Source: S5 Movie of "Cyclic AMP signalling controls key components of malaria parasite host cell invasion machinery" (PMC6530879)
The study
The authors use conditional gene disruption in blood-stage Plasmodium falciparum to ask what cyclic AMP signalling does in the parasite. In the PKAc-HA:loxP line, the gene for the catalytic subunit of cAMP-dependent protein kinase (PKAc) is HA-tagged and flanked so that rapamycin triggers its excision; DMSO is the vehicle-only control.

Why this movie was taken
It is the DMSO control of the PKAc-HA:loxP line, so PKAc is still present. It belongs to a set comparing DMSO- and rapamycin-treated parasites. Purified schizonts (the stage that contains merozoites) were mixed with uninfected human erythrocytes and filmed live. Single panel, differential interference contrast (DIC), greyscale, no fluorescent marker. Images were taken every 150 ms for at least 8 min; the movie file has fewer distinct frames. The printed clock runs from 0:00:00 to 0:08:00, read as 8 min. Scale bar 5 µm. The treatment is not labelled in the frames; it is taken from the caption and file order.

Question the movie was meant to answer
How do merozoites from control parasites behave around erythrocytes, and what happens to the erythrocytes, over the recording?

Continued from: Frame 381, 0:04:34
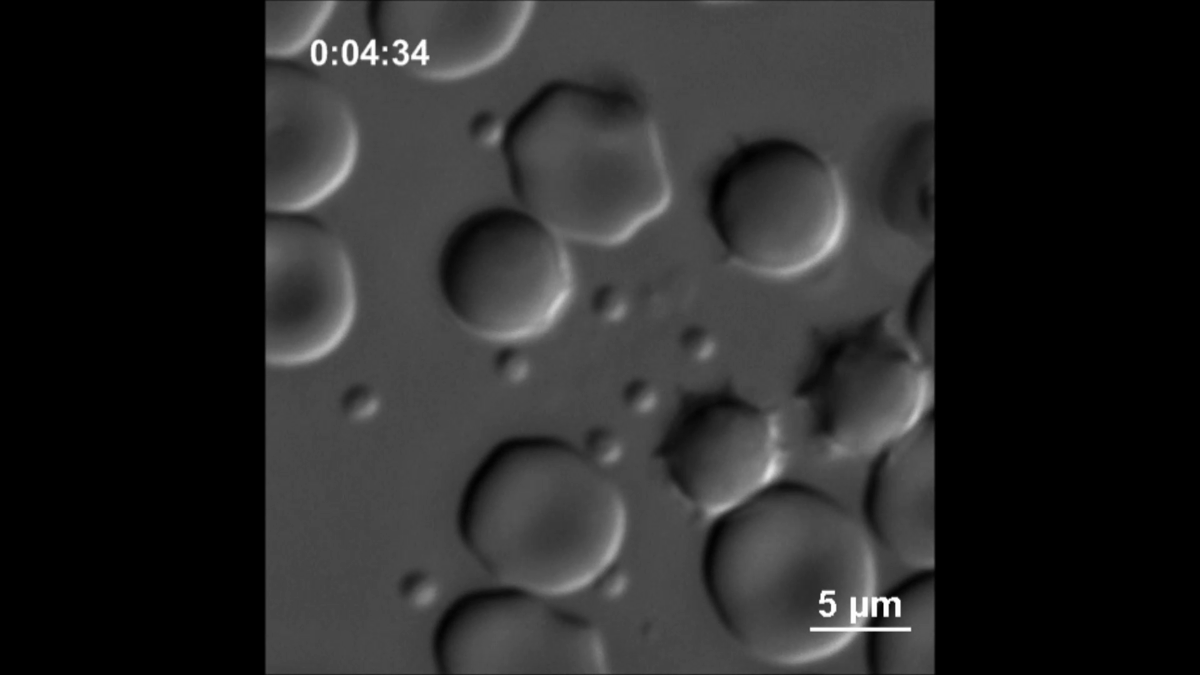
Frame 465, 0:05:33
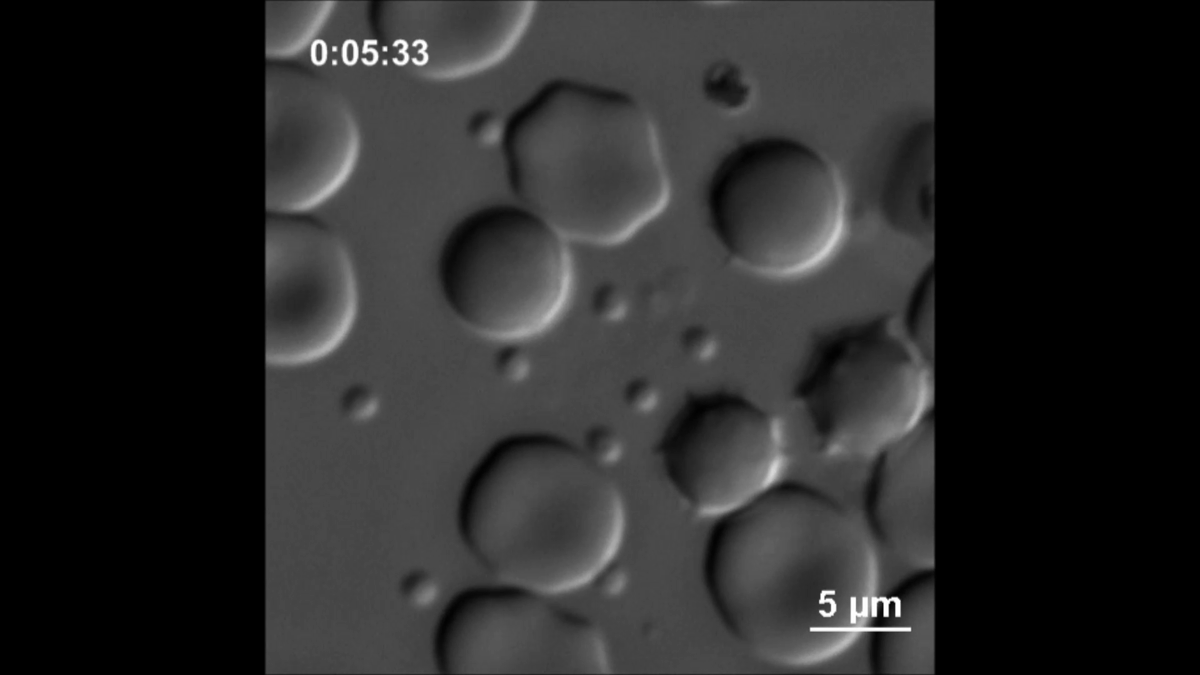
The invaded erythrocytes keep remodelling slowly, and no merozoite visibly deforms or enters a new host. Spicules shorten on the central echinocyte, leaving a rounder body with blunt points, and more modestly on the newest one; the cells hold at about 5.8 and 6.6 µm across. The second host stays spherical with one or two fine projections, and the first host's remaining bulge smooths out by about 5:03. Spicule loss without regained diameter or a disc shape fits progression toward a sphere better than recovery, probably because these cells have lost surface area or remain short of water.

Free merozoites hold their positions, and those touching the lower erythrocyte leave its outline unchanged. They may have lost invasive activity or stuck to the coverslip.

The residual body drifts clear of the angular erythrocyte and comes into focus by 5:23; its dark clumps strengthen its identification as haemozoin. It moves while the merozoites stay fixed, which suggests that the merozoites are anchored rather than merely at rest in still fluid.

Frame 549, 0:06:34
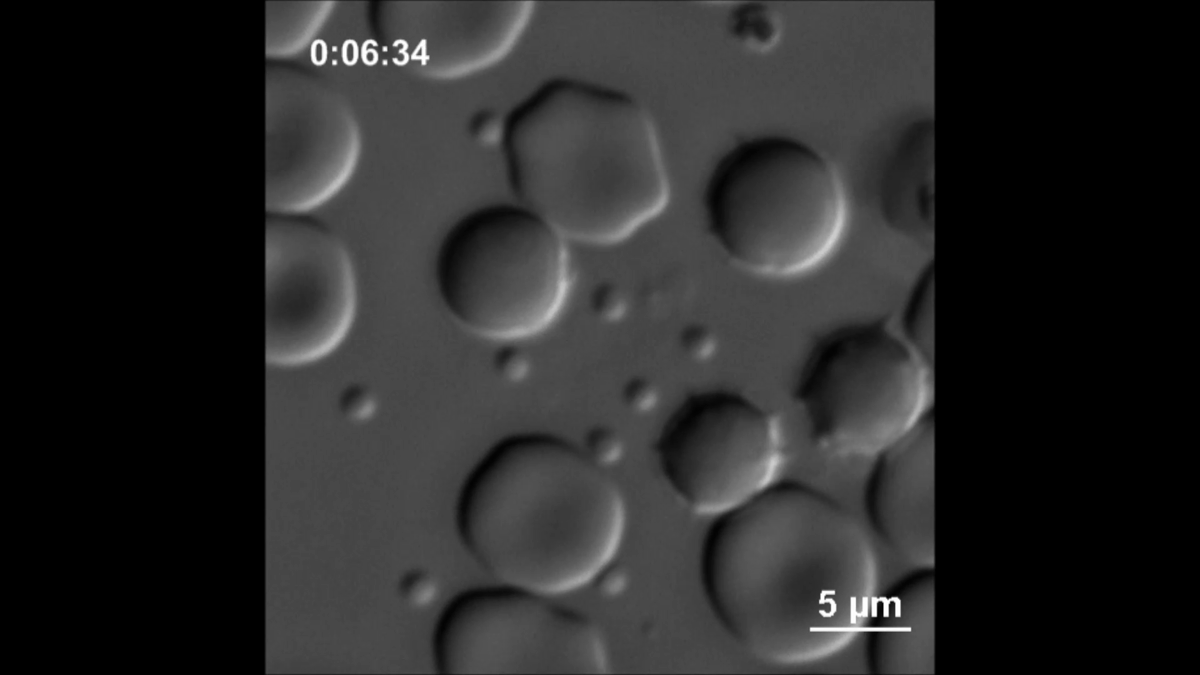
The invaded erythrocytes are moving further into a sphero-echinocyte state, with no new invasion visible. On the central and newest echinocytes, coarse spicules keep shrinking into short, fine points, and the newest cell's lower margin becomes finely beaded, yet neither widens. The second host stays spherical, with fine projections becoming slightly clearer on its rim, so it is not simply smoothing back to normal.

The first host also changes: from about 6:03, small irregular projections appear on its free side and persist to 6:34 while the cell stays compact. I had taken its smoothing as evidence against delayed crenation; mild, late crenation now looks more likely, though adherent membrane fragments could look similar. Persistent dehydration or altered membrane lipid balance probably holds these shapes, and vesicle shedding is possible but not resolved.

Free merozoites remain in place, and those touching neighbouring cells cause no new deformation, consistent with a closed invasion window. The haemozoin body drifts away.

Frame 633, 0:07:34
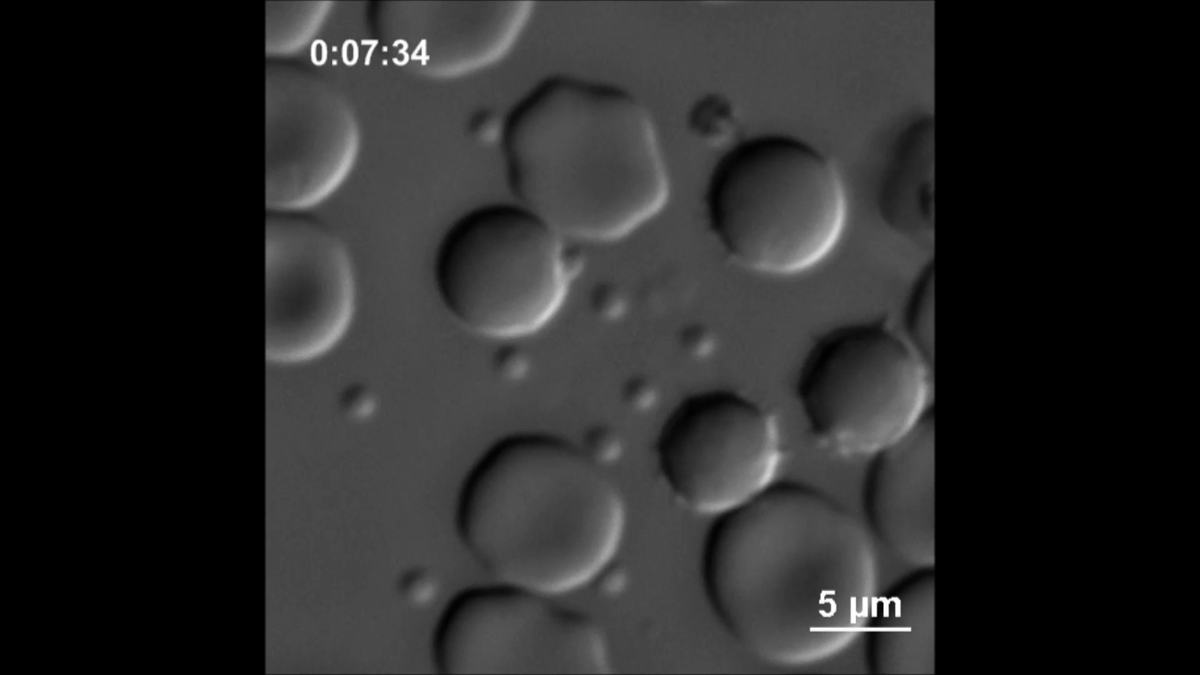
The invaded erythrocytes stay compact and nearly spherical, and no merozoite visibly invades, so by 7:34 none has regained a disc shape. The central and newest echinocytes refine rather than recover: their remaining coarse points become short, fine spicules on smoother bodies of unchanged width, and the second host keeps its fine projections. Lasting water loss or surface loss would explain this.

The first host changes most. The small projection on its free side lengthens from about 7:04, looks forked by 7:24, and by 7:34 carries a rounded body about 1 µm across. Its gradual growth from the rim favours an outward membrane bleb or tether over simple crenation, weakening my reading of mild crenation there. A parasite being expelled, a merozoite or debris caught at the rim and coming into focus could look similar.

The haemozoin body drifts back and reaches the second host without altering its shape. Free merozoites remain stationary and appear inactive.

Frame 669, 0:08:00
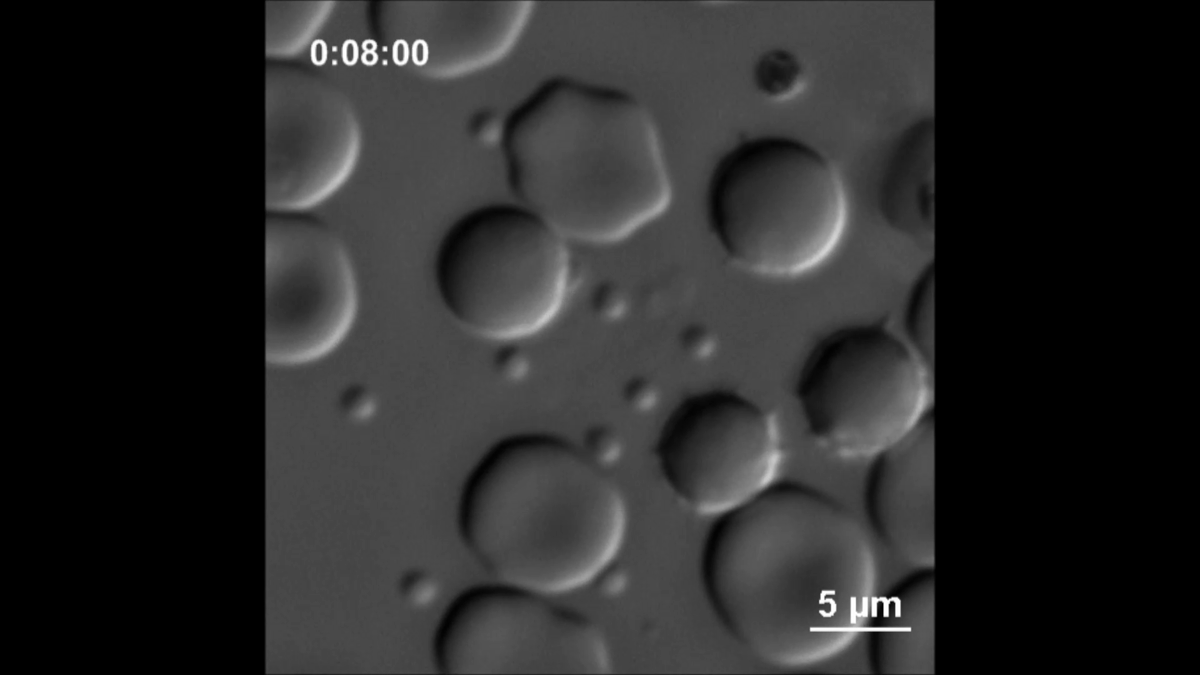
The host erythrocytes end the recording still compact and nearly spherical, with short spicules on the central and newest echinocytes and a few fine projections on the second host. None has regained a disc shape or width, so recovery, if it occurs, takes longer than this movie; in other work it takes 5-10 min (PMC4344246). Lost membrane area or continuing water loss probably holds them there.

The first host's rounded projection does not keep growing. It is still looped at 7:39, disappears against the rim at about 7:41, is looped again at 7:44-7:47, and ends as a thin strand. This weakens my steady-bleb reading; a flexible membrane tether or attached fragment swinging through focus fits better.

The residual body drifts off the second host, leaving its sphere unchanged, while the remaining merozoites stay still and outside. Overall, with PKAc present, merozoites deformed erythrocytes and apparently invaded several within about two minutes. Crenation or sphering then followed in those hosts, while touched neighbours such as the angular cell kept their shape.

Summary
*P. falciparum* merozoites must invade erythrocytes soon after egress: they attach, deform the host and, in other work, enter through an actomyosin-driven tight junction. Here, freshly released merozoites cluster over one erythrocyte at 0:00, then scatter and sample neighbours. Two appear to enter the first host by about 0:48 and a third by 1:31. Probable entries follow in the central cell (near 1:13), the second host (by 1:22 and 1:55) and the host below it (by 2:01, perhaps with a second parasite at its edge). Deformation is strong but reversible, and some merozoites leave after causing it.

The host cells then respond. The first narrows from about 8.0 µm, mottles near 1:31 and becomes a smooth sphere of about 6.3 µm by 2:43. The second crenates from 2:55, the central cell collapses at 3:06-3:18, and the host below the second one spikes at 3:30-3:38. Parasite lipids inserted into the host membrane are a likely cause; blocking the calcium-activated potassium channel did not prevent crenation in other work (PMC8206130). Spicules later shorten, but no host regains its disc shape by 8:00. The remaining free merozoites stay outside and almost still.

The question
Control merozoites contact, deform and apparently invade several erythrocytes, mostly within about two minutes. Four hosts then contract, to about 5.8-6.8 µm from 8.0-8.5 µm: three become echinocytes and one becomes spherical with little or no spiking. Touched neighbours, including the angular and lower erythrocytes, keep their shape and their width of about 8 µm.

The movie answers clearly for deformation and host shape change: 1:31 shows arrowed entries and ruffling, 3:18 crenation, and 5:33 and 8:00 persistent sphero-echinocytes. It answers only partly for invasion, because DIC cannot prove enclosure. Crenation does not prove it either: in the companion rapamycin movie of this line, several erythrocytes crenate while merozoites stay on their surface, and another study saw the same without PKAc (PMC6786871). The contrast relevant to PKAc is therefore whether merozoites sink in or stay outside, and one egress event cannot measure how often.

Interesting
1. Crenation becomes obvious about 90-115 s after probable entry in three hosts, against a mean of 31-38 s in other work (PMC4344246). It then spreads over about 10 s in one host but 20-40 s in the other two. A slow build-up, perhaps of lipid in the outer membrane leaflet, could cross a shape threshold. Confidence is moderate for the delay, low for the mechanism. Imaging a labelled rhoptry lipid or protein together with erythrocyte calcium during invasion would test it.

2. The first host, probably invaded by three parasites, sphered with only brief ruffling. Multiple entries might remove more membrane area. However, the second host and the one below it may also have taken in more than one parasite, and both crenated. Confidence is low. Comparing shape, volume and membrane area with counted fluorescent parasites would test it.

3. Nine merozoites remain outside, almost motionless, although several touch erythrocytes. They may have discharged their organelles, lost activity or stuck to the coverslip. Confidence is high for the lack of visible entry, low for the cause. Surface AMA1 staining, viability dyes and non-adhesive chambers, or adding fresh merozoites to the same erythrocytes, would separate parasite exhaustion from host resistance.

